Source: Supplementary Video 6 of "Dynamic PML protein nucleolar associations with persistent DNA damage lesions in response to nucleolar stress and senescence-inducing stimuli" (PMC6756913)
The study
The authors expose non-cancerous human retinal pigment epithelial cells (RPE-1 hTERT) to doxorubicin, a topoisomerase II inhibitor that damages DNA and disturbs nucleoli, and use live imaging and high-resolution microscopy to follow where PML, the structural protein of PML nuclear bodies, lies relative to the nucleolus.

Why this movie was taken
It appears to be one of four examples (Videos 4-7) following PML near individual nucleoli in live cells kept in 0.75 µM doxorubicin. Green is EGFP-PML IV. Red is probably RFP-B23 (nucleophosmin, a nucleolar marker); the text for this group names only EGFP-PML IV, so this is unsure. The small crop has two panels of the same field: left, green and red together; right, red alone. Widefield time-lapse, 40x objective, 37°C. Filming ran in three sessions within 72 h of adding the drug; this one is probably from the 24-48 h session. There are 34 frames; the frame interval is not stated, and no clock or scale bar is visible.

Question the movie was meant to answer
Does the distribution of PML relative to the nucleolus change over time during drug exposure, and if so, how and where?

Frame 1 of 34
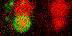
The system is a nucleolus and its PML partner inside a living RPE-1 nucleus exposed to doxorubicin. Nucleoli are condensates built around ribosomal DNA, where RNA polymerase I transcribes rRNA and proteins such as nucleophosmin (B23, probably the nucleolar marker here) help assemble ribosomal subunits. PML normally scaffolds separate nucleoplasmic bodies and stays off active nucleoli. In other work on these cells and this drug, rDNA breaks and polymerase I inhibition bring PML onto nucleolar caps, first as bowls and funnels open to the nucleolus; funnels can later become closed PML bodies that hold nucleolar material, rDNA and break markers beside the nucleolus (PMC11466457). The movie asks whether such an association is stable or remodels over time.

Here PML is already engaged with one part of the nucleolar material. EGFP-PML IV surrounds a rounded, marker-containing lobe, strongest along its sides and far end, while the lobe's centre is richer in nucleolar marker, as expected of a shell around a core. Widefield blur from above and below could account for some of the overlap inside. The larger adjoining nucleolar mass carries little PML, and the marker appears continuous between the two, so the lobe may be a protruding part of the nucleolus or a PML-wrapped body lying against it. A smaller PML focus beside the larger mass is probably an ordinary PML body, though it could be a nucleolar contact.

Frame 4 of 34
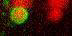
The PML shell holds on to its lobe through this interval, so this is a lasting association rather than a passing collision. The lobe and the larger nucleolar mass shift together, most simply because the nucleus or cell moved, so the displacement need not mean that PML is pulling nucleolar material. The small PML focus does not share that shift fully and ends up about a fifth closer to the lobe, as expected of a separate body, although it lies at the edge of the crop and is hard to follow.

The marker-rich core now looks more centred. EGFP-PML IV is also visible on the side facing the larger mass, which suggests that PML wraps most of the lobe instead of only capping its outer end. A slight rotation or focus change could also reveal that side. The nucleolar marker dims briefly between lobe and mass, clearest in frame 3, then looks continuous again, so the frames do not show separation. PML probably persists here through multivalent binding to itself and to the lobe's surface, while the rest of the nucleolus remains largely PML-free.

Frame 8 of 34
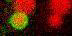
The PML-wrapped lobe is becoming more distinct from its parent nucleolus while staying attached. In frames 5 to 7 the nucleolar marker forms a broad column running into the larger mass. By now it narrows to a waist beside a rounded core that is slightly richer in marker than before, though signal still bridges the two. A similar waist in frame 3 was lost again, so this one does not establish pinching off. The larger mass has also shifted sideways relative to the lobe, so the lobe may be hinging on a flexible neck; rotation of the nucleus could produce the same view.

PML keeps its shell throughout. Its rim softens and then sharpens again, which focus could explain, so this is not evidence of PML loss and recruitment. A small PML bulge persists on the lobe's flank in the last three frames, perhaps a local thickening or a touching PML body. The separate PML focus stays at the crop edge while the lobe moves the other way, and by frame 8 it is mostly out of view, which argues against a fixed connection between them.

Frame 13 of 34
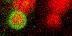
The PML-wrapped lobe keeps its neck to the parent nucleolus, and the constriction now looks like a real feature because it recurs across these frames. Nucleolar marker still bridges the two bodies; it is weakest in frame 12 and recovers in frame 13, so the lobe is constricted but not shown to be free. EGFP-PML IV forms a nearly closed ring that includes the neck side. A PML layer there could restrict mixing between lobe and nucleolus, though widefield overlap cannot show whether it crosses the neck or lies above or below it.

The lobe is slightly larger than in the first frames, by about 6% in diameter, with its rim and marker-rich core sharply resolved in frames 9, 10 and 13. It is therefore a lasting compartment that grows little and does not disperse. The marker in the core is brightest in frame 9 and then eases back to its earlier level. The flank bulge fades into the rim, so it was probably a passing thickening or a focus effect. From about frame 11, a faint patch of apparent PML signal overlies the larger mass. It may be a second, weak contact or an out-of-focus PML body, and it needs to persist before it counts as recruitment.

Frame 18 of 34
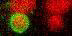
The PML-wrapped lobe has been growing slowly, and its connection to the parent nucleolus weakens by the end of this interval. The EGFP-PML IV shell is now about a tenth wider than in the first frames. Its total PML signal is roughly 15% higher at about the same average brightness, so PML seems to be added as the surface enlarges. A sharper rim argues against blur as the cause of the larger outline. The core keeps its nucleolar marker, so growth may come from nucleolar material entering or from swelling; the images do not distinguish these.

Nucleolar marker still bridges lobe and mass, but it dips in frame 16 and again in frame 18, while the PML ring shows a clear neck-side arc. Earlier dips recovered, so this could be progressive constriction or only a change in tilt or focus; separation is not established. Lobe and mass end up displaced in the same direction, so nuclear movement explains the shift better than the lobe pulling away. The apparent PML patch over the larger mass fades and does not persist as a distinct structure, so it was probably not stable recruitment. PML stays selective for the lobe, perhaps because its surface differs in composition from the rest of the nucleolus.

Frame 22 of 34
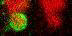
The PML shell opens on one flank, and the lobe regains a broad link to its parent nucleolus. EGFP-PML IV still forms a nearly closed ring through frame 20. In frame 21 the shell starts to shrink and thins on one side near the nucleolus, and by frame 22 there is a clear gap there. PML stays bright on the opposite flank and outer end, leaving a C-shaped shell. The neck stays weak from frame 18 through 21. In frame 22 nucleolar marker fills the gap and runs in a slanting column from the larger mass into the lobe, so the constriction did not go on to visible separation.

Before the shell opens, the lobe's core already carries less marker than it did: in frames 19 to 22 it is roughly a tenth to a fifth below earlier levels, while the parent nucleolus changes little. General bleaching therefore does not explain the drop, though dilution in the grown lobe or tilt could.

The matching position of gap and bridge suggests that PML is absent where nucleolar material is continuous. PML may have locally rearranged or dissociated, perhaps letting lobe and nucleolus fuse more widely. Alternatively, the lobe rotated and brought an existing opening into view. Only two frames show the change, so it needs to persist.

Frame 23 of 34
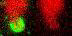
The PML shell has opened from a nearly closed ring into a cup facing the parent nucleolus, so the gap seen in frame 22 persists and now takes in most of the neck side. EGFP-PML IV remains on both flanks and the outer end, with one arm reaching further toward the nucleolus than the other. Nucleolar marker enters through the mouth as a continuous, tapering column, and the separate marker-rich core is gone: marker at the centre of the PML structure falls by about a fifth in this one step. The lobe now looks like a PML-capped projection of the nucleolus.

The cup covers about a fifth less area than the C-shaped shell one frame earlier, yet its total PML signal falls only slightly, so the brighter, thicker wall is best read as the same PML packed into less space, without net recruitment. PML from the neck side may have slid or condensed onto the remaining surface, perhaps as the lobe merged more broadly with the nucleolus. A turn of the lobe could also stack more PML along the line of sight, and PML entry into the lobe is not shown. Three successive frames of opening make local shell remodelling more likely, but rotation is not excluded.

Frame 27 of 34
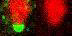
The PML cup shrinks to a compact body on the nucleolar tip and loses much of its PML, as the lobe it enclosed loses its separate nucleolar core. In frame 24 EGFP-PML IV already fills much of the cup's interior. The cup then shortens, until by frame 27 it is a small, dense half-dome with a flat face against the nucleolus. Over the same frames the nucleolar marker tapers and fades inside the cup, the edge of the parent nucleolus extends toward the cap as a blunt tip, and overlap becomes limited mostly to the contact line.

The simplest reading is that lobe material flowed back through the open mouth into the nucleolus, whose marker is about a tenth brighter by frame 27. Alternatively, the marker was lost from the lobe while PML filled it, or the lobe tilted. Steady change over several frames makes remodelling likelier than tilt alone. What remains of the PML stays dense, but the cap's total signal drops by roughly two fifths between frames 24 and 27, so this is net loss or release as well as compaction; part of the structure leaving focus could contribute. A few more small PML foci are visible nearby by frames 26 and 27 and stay separate, so some PML may be returning to ordinary bodies, though no transfer is seen.

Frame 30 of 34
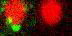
The PML cap keeps losing material while the nucleolus gains a probable second PML contact on its flank. A small PML body beside the nucleolus closes in during frame 28, overlaps the edge of the nucleolar marker from frame 29, and brightens as it does so. It lies close to the cap but is not visibly fused with it. The body and the nucleolus move toward each other, so a shared shift of the whole nucleus does not explain the approach. They could still lie at different depths, and two frames of overlap do not establish binding. From frame 29 a fainter PML patch also overlaps the opposite flank. If these contacts are real, other parts of the surface can also hold PML.

The cap shrinks by about a third in area and loses about two fifths of its PML signal between frames 27 and 30. The flank body gains much less than the cap loses, so direct transfer could account for only part of it. A trace of the cup-like pattern, with marker inside, returns in frame 28 and is then lost, so the collapse was nearly but not fully complete. The nucleolus ends in a rounded tip with no separate lobe, which fits reabsorption of the lobe, although loss of marker from it remains possible.

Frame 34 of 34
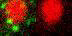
The former PML cap dwindles to the size of an ordinary PML body and seems to come away from the nucleolar tip, while the flank body keeps its contact. Its broad, flat-faced half-dome shrinks through frames 31 and 32, is nearly round by 33, and in frame 34 sits beyond a narrow marker-poor gap. From frame 30 to 34 it loses about two fifths of both its area and its PML signal, so loss of PML continues as contact weakens. Its rounding may reflect PML's own cohesion, but blur alone would round so small a body. The gap is clear in only one frame, so the nucleolus may have withdrawn or tilted.

The flank body overlaps the nucleolar edge through all five frames, which strengthens the case for a real contact. It nearly joins the former cap in frames 31 to 33, then stands apart without visible fusion. An overlap on the opposite flank is strongest in frames 31 and 32 and then fades.

Across the movie, PML goes from a growing shell to cup, cap and small body, probably as the lobe is reabsorbed. The last body holds under a fifth of the PML signal of the frame 23 cup, while more small PML foci surround the nucleolus than at the start. The association is therefore dynamic: most of this PML is released or lost from the structure, and contact weakens at one site while holding at another.

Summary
The nucleolus is a condensate built around ribosomal DNA, and PML scaffolds nuclear bodies that normally stay off it. In other work on doxorubicin-treated RPE-1 cells, PML gathers at nucleolar caps as bowls and funnels, which can become closed PML bodies holding nucleolar material and damaged rDNA (PMC11466457). In this cell, EGFP-PML IV already surrounds one nucleolar lobe at frame 1, while the larger mass carries little PML. Through frame 20 the shell is nearly closed around a core rich in the nucleolar marker (probably B23). The shell grows about a tenth in diameter by frame 18, and its neck to the parent nucleolus narrows, most clearly in frames 18-21, without proven separation. In frames 21-23 the shell opens on the neck side into a cup, and the marker runs through the mouth. By frame 27 a dense cap sits on the nucleolar tip, with no separate lobe, probably because the nucleolus reabsorbed it. The PML structure then dwindles, ending as a small body with under a fifth of the cup's signal, apparently apart from the tip in frame 34. A second PML body touches the nucleolar flank from frame 29. The frame interval is unknown, so rates cannot be given.

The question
Yes, PML distribution changes, and the movie answers this partly. PML moves from a shell around a lobe (frames 1-20), through an open cup (21-23), to a shrinking cap on the nucleolar tip (27-30) and a small body beside it (34). The change is local: opening starts near the neck, and most of the larger nucleolus stays PML-poor. The shell-to-cap sequence and the fall in its PML signal are clear. Final detachment rests on one frame, and the lobe's fate is inferred, since tilt, focus or marker loss could contribute. The movie does not show how the shell first formed. A companion movie of the same study (Video 5) shows nearly the reverse, an open PML funnel shortening into a ring around a small lobe, so a shell like this one could arise that way. With one nucleolus and no untreated control, it cannot show how common the sequence is or that doxorubicin causes it.

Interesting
1. The shell opens where nucleolar material is continuous (frames 22-23), and the lobe's core already holds less marker in frames 19-20 while the parent does not dim to match. The lobe may be changing before PML lets go, or growth and rotation may explain both. Confidence is moderate to low. Fast three-dimensional imaging, with photobleaching of marker in the lobe, would test both the opening and exchange with the nucleolus.

2. PML first packs into less space with almost no change in total signal (frame 23), then is progressively lost (frames 24-34) while more small PML foci appear nearby. It may return to the nucleoplasm and ordinary PML bodies. Confidence is moderate for the loss and low for the destination, because focus could contribute. Photoconverting the PML cap and imaging the whole volume would show where it goes. PML's SUMO-interacting motif and exon 8b region are already reported to be needed for recognising the nucleolar cap (PMC11466457), so weakening that binding is a candidate cause.

3. A second PML body stays on the flank through frames 29-34, near the former cap but without visible fusion. The nucleolar surface may have distinct PML-binding sites. Confidence is low to moderate, because the two could overlap in depth. Super-resolution imaging with rDNA and DNA-damage markers could test this.

